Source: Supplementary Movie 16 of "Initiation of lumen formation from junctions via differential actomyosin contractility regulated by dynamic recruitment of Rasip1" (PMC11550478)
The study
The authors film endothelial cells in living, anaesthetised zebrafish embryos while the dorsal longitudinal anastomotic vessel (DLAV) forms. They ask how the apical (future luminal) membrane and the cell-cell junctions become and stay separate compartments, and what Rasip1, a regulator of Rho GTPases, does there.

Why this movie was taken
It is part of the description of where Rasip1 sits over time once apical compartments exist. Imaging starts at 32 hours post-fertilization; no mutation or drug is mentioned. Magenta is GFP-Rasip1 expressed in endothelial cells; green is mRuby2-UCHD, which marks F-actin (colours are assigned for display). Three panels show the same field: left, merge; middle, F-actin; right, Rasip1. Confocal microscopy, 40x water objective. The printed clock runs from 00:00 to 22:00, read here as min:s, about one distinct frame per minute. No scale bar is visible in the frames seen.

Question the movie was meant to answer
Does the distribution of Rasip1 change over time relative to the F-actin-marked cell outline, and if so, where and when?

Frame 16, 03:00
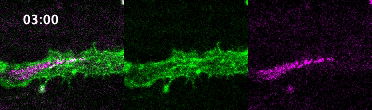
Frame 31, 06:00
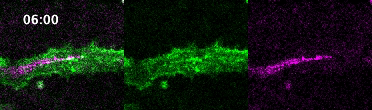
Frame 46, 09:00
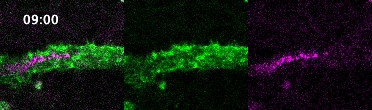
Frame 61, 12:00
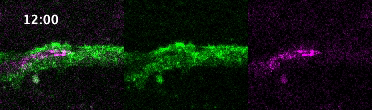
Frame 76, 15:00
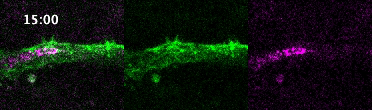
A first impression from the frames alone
Successive actin structures recur at one axial position, which may be an unmarked cell border that Rasip1 first crosses and then vacates. Seen: the ventral actin focus (about 02:00-10:00), the dense patch and transverse band at the Rasip1 tip (09:00-13:00) and the inner actin spot (about 15:00-21:00) lie at similar distances from the round body, by eye within about a fifth of each other. A step or gap in the dorsal actin line, around 16:00-19:00, lies roughly above the inner spot. Rasip1 extends slightly past this site early on, reaches about this far at 10:00-12:00, and then leaves it. Inference: these may be different views of one persistent boundary across the cord, perhaps an endothelial cell-cell border, with Rasip1 leaving it and the actin remaining. The notes treated these as separate foci with different lifetimes. If correct, Rasip1 would be moving away from one border, not simply onto the nearest one.

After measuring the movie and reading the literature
Actin spots near Rasip1's vacated end
In one film of one forming fish vessel, actin spots appear in turn near the place where the Rasip1-coated compartment used to end, but the alignment is not clearly better than chance and, with no junction marker, nothing shows that the place is a cell border.

Said first: the claim needs a junction marker in this cord, which does not exist, and the one chance test that can be run does not clearly support it. There is one cord and one retreat (n = 1), and 0 of 3 other movies repeats it.

What is seen: three actin structures follow one another at similar distances from a round body that moves with this part of the cord: +32.5 px at 2-9 min, +34.4 at 10-13 and +37.1 at 15-21. A dorsal gap lies near, at +34 to +40. Everything falls within about 2 um. Over the same time the Rasip1 tip goes from +43 to +13 px. Its bright end sat at +30 to +35 until about 11 min, with a dim tail beyond, so the site is better called the old bright end of the Rasip1 compartment than a line that Rasip1 crosses.

What goes against a special site: the cord is full of actin foci. Random placement matches the coverage somewhere in 80% of trials, and at the Rasip1-defined window in 10%. The gap is the deepest dorsal gap in only 11 of 23 minutes. Ventral actin fades from 10 min while dorsal actin and background hold, so the succession partly coincides with a change in visible depth. The published figure looks like a fuller projection.

Figure 6F draws its pre-contraction line at this site and shows actin at or just past it at 12, 15 and 19 min. This is the same event, so it confirms the actin but is not a repeat. The authors describe Rasip1 moving to a constricting junction and do not comment on the actin.

Whether it is a border is untested. UCHD marks junctions, but in Fig. S6C bright spots with little Cdh5 are also visible. In the one ring tail scored in Movie 15, Cdh5 in the vacated zone falls from 141 to 39 and does not outlast Rasip1. Movies 17 and 13 cannot test it.

The nearest known work reports repeated actin protrusions at a junctional site and at poles of these same rings, and constricting luminal pockets are known. What is left as new is at most one case of actin near an old pole after Rasip1 has gone. My reading is a retracting pole with lingering or reforming actin (45%), chance alignment (37%), a standing border (12%) or one structure seen at changing depth (6%). Cdh5 or ZO-1 with Rasip1 in full-depth stacks, over several retreats, would decide.

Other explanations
1. Chance alignment of unrelated cortical or filopodial actin foci, about 0.37. For: P = 0.80 anywhere, 0.10 at the Rasip1-defined window; foci differ in depth; Fig. S6C wild type shows bright UCHD spots with little Cdh5, by eye. Against: focus and gap drift together; Fig. 6F shows actin near its line at three later times (same event, so not independent).
2. Standing unmarked cell border that Rasip1 vacates (the finding's reading), about 0.12. For: actin near one place over about 20 min with a dorsal gap near it. Against: no Cdh5 or ZO-1; in the one marked tail of Movie 15, maximum Cdh5 in the vacated zone falls from 141 to 39 by frame 49 and stays 34-43 (background 24-28), while Rasip1 is still seen to about y 135 at frame 49, so Cdh5 did not outlast Rasip1.
3. One structure seen at changing depth, about 0.06 alone, and able to add to the others. For: ventral fading from 10 min, crisp ventral margin in Fig. 6F at 19:00. Against: the inner spot is distinct in the figure.

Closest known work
Nearest: PMC6119192 (opened passages): actin protrusions at poles of DLAV junctional rings, repeated at the same junctional site, median 6 min. Same vessel and actin behaviour; differs: no Rasip1, elongation rather than retreat. Left as new, at most: in one case, actin near the old pole after Rasip1 has left.
PMC11550478 (source, opened): same event and Rasip1 relocation; no comment on the actin.
PMC11564304 (opened passages): oscillatory constriction of luminal pockets along junctions, with Myl9a and UCHD; no left-behind actin in passages read.
PMC8380458 (opened passages): Rasip1 needed for tricellular junctions and a stable apical compartment; differs: mutant phenotypes.
PMC4733052 (search abstract only): HEG1 anchors Rasip1 at junctions.

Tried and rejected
Unusual clustering of foci: not supported anywhere on the axis (P = 0.80), not clear at the Rasip1-defined window (P = 0.10). Dorsal gap as a unique landmark: rejected, deepest in 11 of 23 minutes. Drift as cause of the Rasip1 retreat: rejected, tip-to-body goes from 43 to 13 px while the site shifts about 5. Spliced frames: none. Saturation: up to 0.15% of green pixels in frames sampled. Bleaching: body falls about 125 to 104, background flat. Slip across the site: not measurable. Automatic lower-edge tracking of Cdh5 in Movie 15 failed (edge jumped between frames), so I rely on the kymograph and residual Cdh5. Movies 17 and 13 as controls: unsuitable.

